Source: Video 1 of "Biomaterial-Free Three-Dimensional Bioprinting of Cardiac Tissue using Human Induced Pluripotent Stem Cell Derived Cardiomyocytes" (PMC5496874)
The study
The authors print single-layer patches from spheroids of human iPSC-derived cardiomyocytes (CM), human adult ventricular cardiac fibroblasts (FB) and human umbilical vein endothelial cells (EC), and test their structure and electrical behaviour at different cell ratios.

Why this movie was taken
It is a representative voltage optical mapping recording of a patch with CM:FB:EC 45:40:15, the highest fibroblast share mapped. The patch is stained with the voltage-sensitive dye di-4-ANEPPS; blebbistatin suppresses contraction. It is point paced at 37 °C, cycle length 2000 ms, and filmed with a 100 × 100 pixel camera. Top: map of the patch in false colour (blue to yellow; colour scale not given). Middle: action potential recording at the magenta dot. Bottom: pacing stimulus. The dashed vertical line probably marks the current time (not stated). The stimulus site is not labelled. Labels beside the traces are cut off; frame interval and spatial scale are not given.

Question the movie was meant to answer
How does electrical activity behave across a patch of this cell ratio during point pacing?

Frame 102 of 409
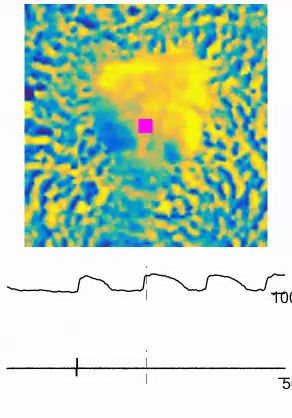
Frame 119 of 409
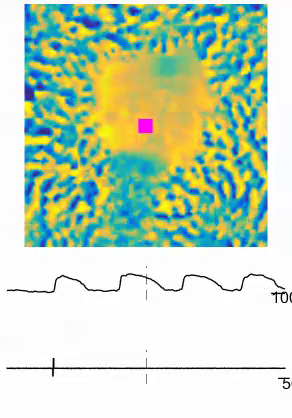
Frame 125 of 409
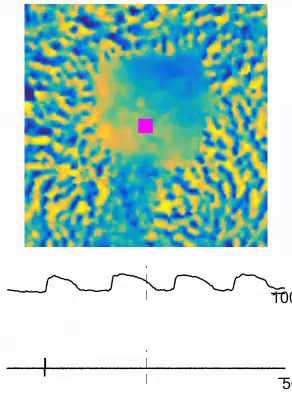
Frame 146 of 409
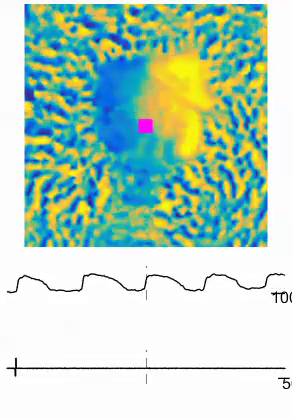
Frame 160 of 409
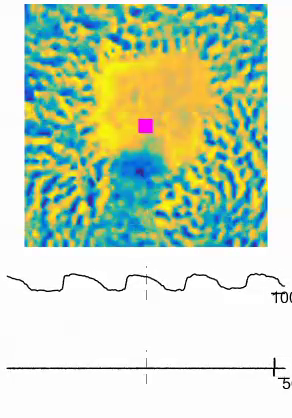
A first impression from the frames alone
The leading site shifts once, then one small cluster drives three beats. Seen: the first unstimulated beat begins in the far interior. The next three begin in the same small interior cluster (clearest at frame 187, where it is depolarised while almost everything else rests). The whole patch is at rest before each, which argues against sustained re-entry. Inference: two nearby sites may compete, and one takes over as the run proceeds. A small source that can excite resting neighbours may be partly insulated by non-myocytes. The shift is only about a fifth of the patch width and rests on one beat.

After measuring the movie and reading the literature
Extra heartbeats settle on one small site
In one recording of one printed human heart-muscle patch, a paced beat was followed by four extra beats: the first began in the upper part of the patch, and the other three all began at nearly the same spot about a fifth to a third of the patch width away.

Whether this behaviour repeats, and what causes it, cannot be tested here: there is one run, one patch and no second voltage movie. What follows is a description of four beats.

A paced patch should answer each stimulus once. Here the stimulus at frame 52 gave a wave rising from the electrode end, followed by four unstimulated beats 430–450 ms apart, taking 10 ms per frame from the stimulus spacing.

Full-rate maps, the test the first reader proposed, place the stimulated beat at the electrode end, as they should. The first extra beat began with a weak foot near (73,35) and broke out higher up. The other three (3 of 4) began within a pixel or two of (80,46), a quarter of the patch width from the right edge. Their maps correlate at 0.99 with each other but at 0.64–0.68 with the first. The top led the later focus by one frame in the first beat and trailed it by about three in the rest. The difference survives two timing rules, four smoothing levels and a lag-matched null. Its size does not settle: 0.20 to 0.36 of the patch width. The foot at frame 96 barely clears noise.

Before the extra beats the imaged tissue rested for 15, 9, 10 and only 3 frames; the last interval has a raised, off-focus baseline. Visible in-plane re-entry is therefore unlikely; a path in depth is not excluded, and the first extra beat starts beside the paced wave's end. Later beats start far from where their predecessors ended. Focal firing is the best account. Automatic and triggered firing cannot be separated: there is no local diastolic ramp, and the run is several times faster than the spheroid rates the authors plot. Two competing sites are only slightly favoured over one source with changing exits. Insulation by non-myocytes is untested; the stained patches are of another cell ratio.

The authors mention arrhythmic activity in the middle of fibroblast-rich patches but map only paced beats. The nearest paper opened already shows ectopic beats with two origins in fibroblast-rich human tissue, and shifts of leading site are known in cultures. What is left as new is one short sequence in a new tissue format. Next: many runs per patch, with voltage and calcium mapped from both faces.

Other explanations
1. One source, different surface exits (about 25–30%). For: beat-1 foot only 0.20 width from the late focus; foot then breakout. Against: the late focus is 1 frame late in beat 1 and leads by about 3 frames in 3 of 3 later beats.
2. Re-entry, echo or a hidden slow path in depth (about 20%). For: beat 1 begins at (72.8,25.5), next to the paced wave's end at (76.8,24.7); fast steady cycle. Against: no visible bridge through 9–15 resting frames in 3 of 4 intervals; in 3 of 3 later beats the start is far from the previous wave's end. Depth is untested.
3. Triggered versus automatic focus: not separable. For triggered: run follows a paced beat, is fast compared with Fig 3E, and is silent after the stimulus at frame 252 until frame 409 (about 1.5 s). For automatic: steady 430–450 ms cycle. The recording also opens on a declining signal, probably an earlier beat, so the paced beat need not be the initiator.
4. Timing, colour-inversion, compression or smoothing artefact (under 5%). Against: survives two timing rules, four smoothing levels and a matched null.
5. Motion or electrode shadow (under 5%). A noisy region below the tissue brightens independently (frames 222–233, 308–340) about 40 px from the focus. It coincides with the raised baseline before beat 4, so that beat's resting interval is the weakest, but beats 2 and 3 give the same map.

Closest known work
Nearest: PMC7381987 (opened). hiPSC-CM engineered tissues with 15% adult human cardiac fibroblasts, di-4-ANEPPS and blebbistatin. Same: ectopic beats during pacing, spontaneous beating near 2 Hz, spontaneous beats from two places. Differs: no hand-over to one repeating site within a run in the passages read; scaffold-cast tissue rather than printed spheroids. Left as new: only the one-run sequence of a single shift followed by three beats from one site.
PMC4452796 (opened): neonatal rat monolayers, calcium mapping; on average 1.3–2.8 activation sites per 30 s and pauses between bursts of faster beats. Same: leading site changes within a recording. Differs: rat, 2D, spontaneous.
PMC9135279 (opened): software that detects 'pacemaker translocations' and the stable periods between them in cardiomyocyte cultures. Same class of event; differs in MEA and 2D.
PMC4736407 (opened): adult cardiac fibroblasts make ESC-CM beating irregular and prolong APD; one electrode per culture analysed, so no origin.
PMC5877903 (opened at one passage): model of pacemaker-cell clusters among quiescent cells.
PMC11263024 (not opened, abstract): hPSC-CM graft arrhythmias described as focal.

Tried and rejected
Duplicate-frame check: none. 15% onset threshold: unstable origins, not used. Automatic stimulus-column detection failed; read by eye instead. Diastolic slope maps: no reproducible focal ramp; the raised slope before beat 4 is broad and off-focus. APD maps: only small gradients, no isolated long-APD island at the focus. The first null mixed lags and edge pixels; replaced by a lag-matched null. Video 2: no electrical data. Fig 5C versus this movie: 95 ms total activation against about 55 ms for the paced beat and a different late corner; whether it is the same patch is not established.

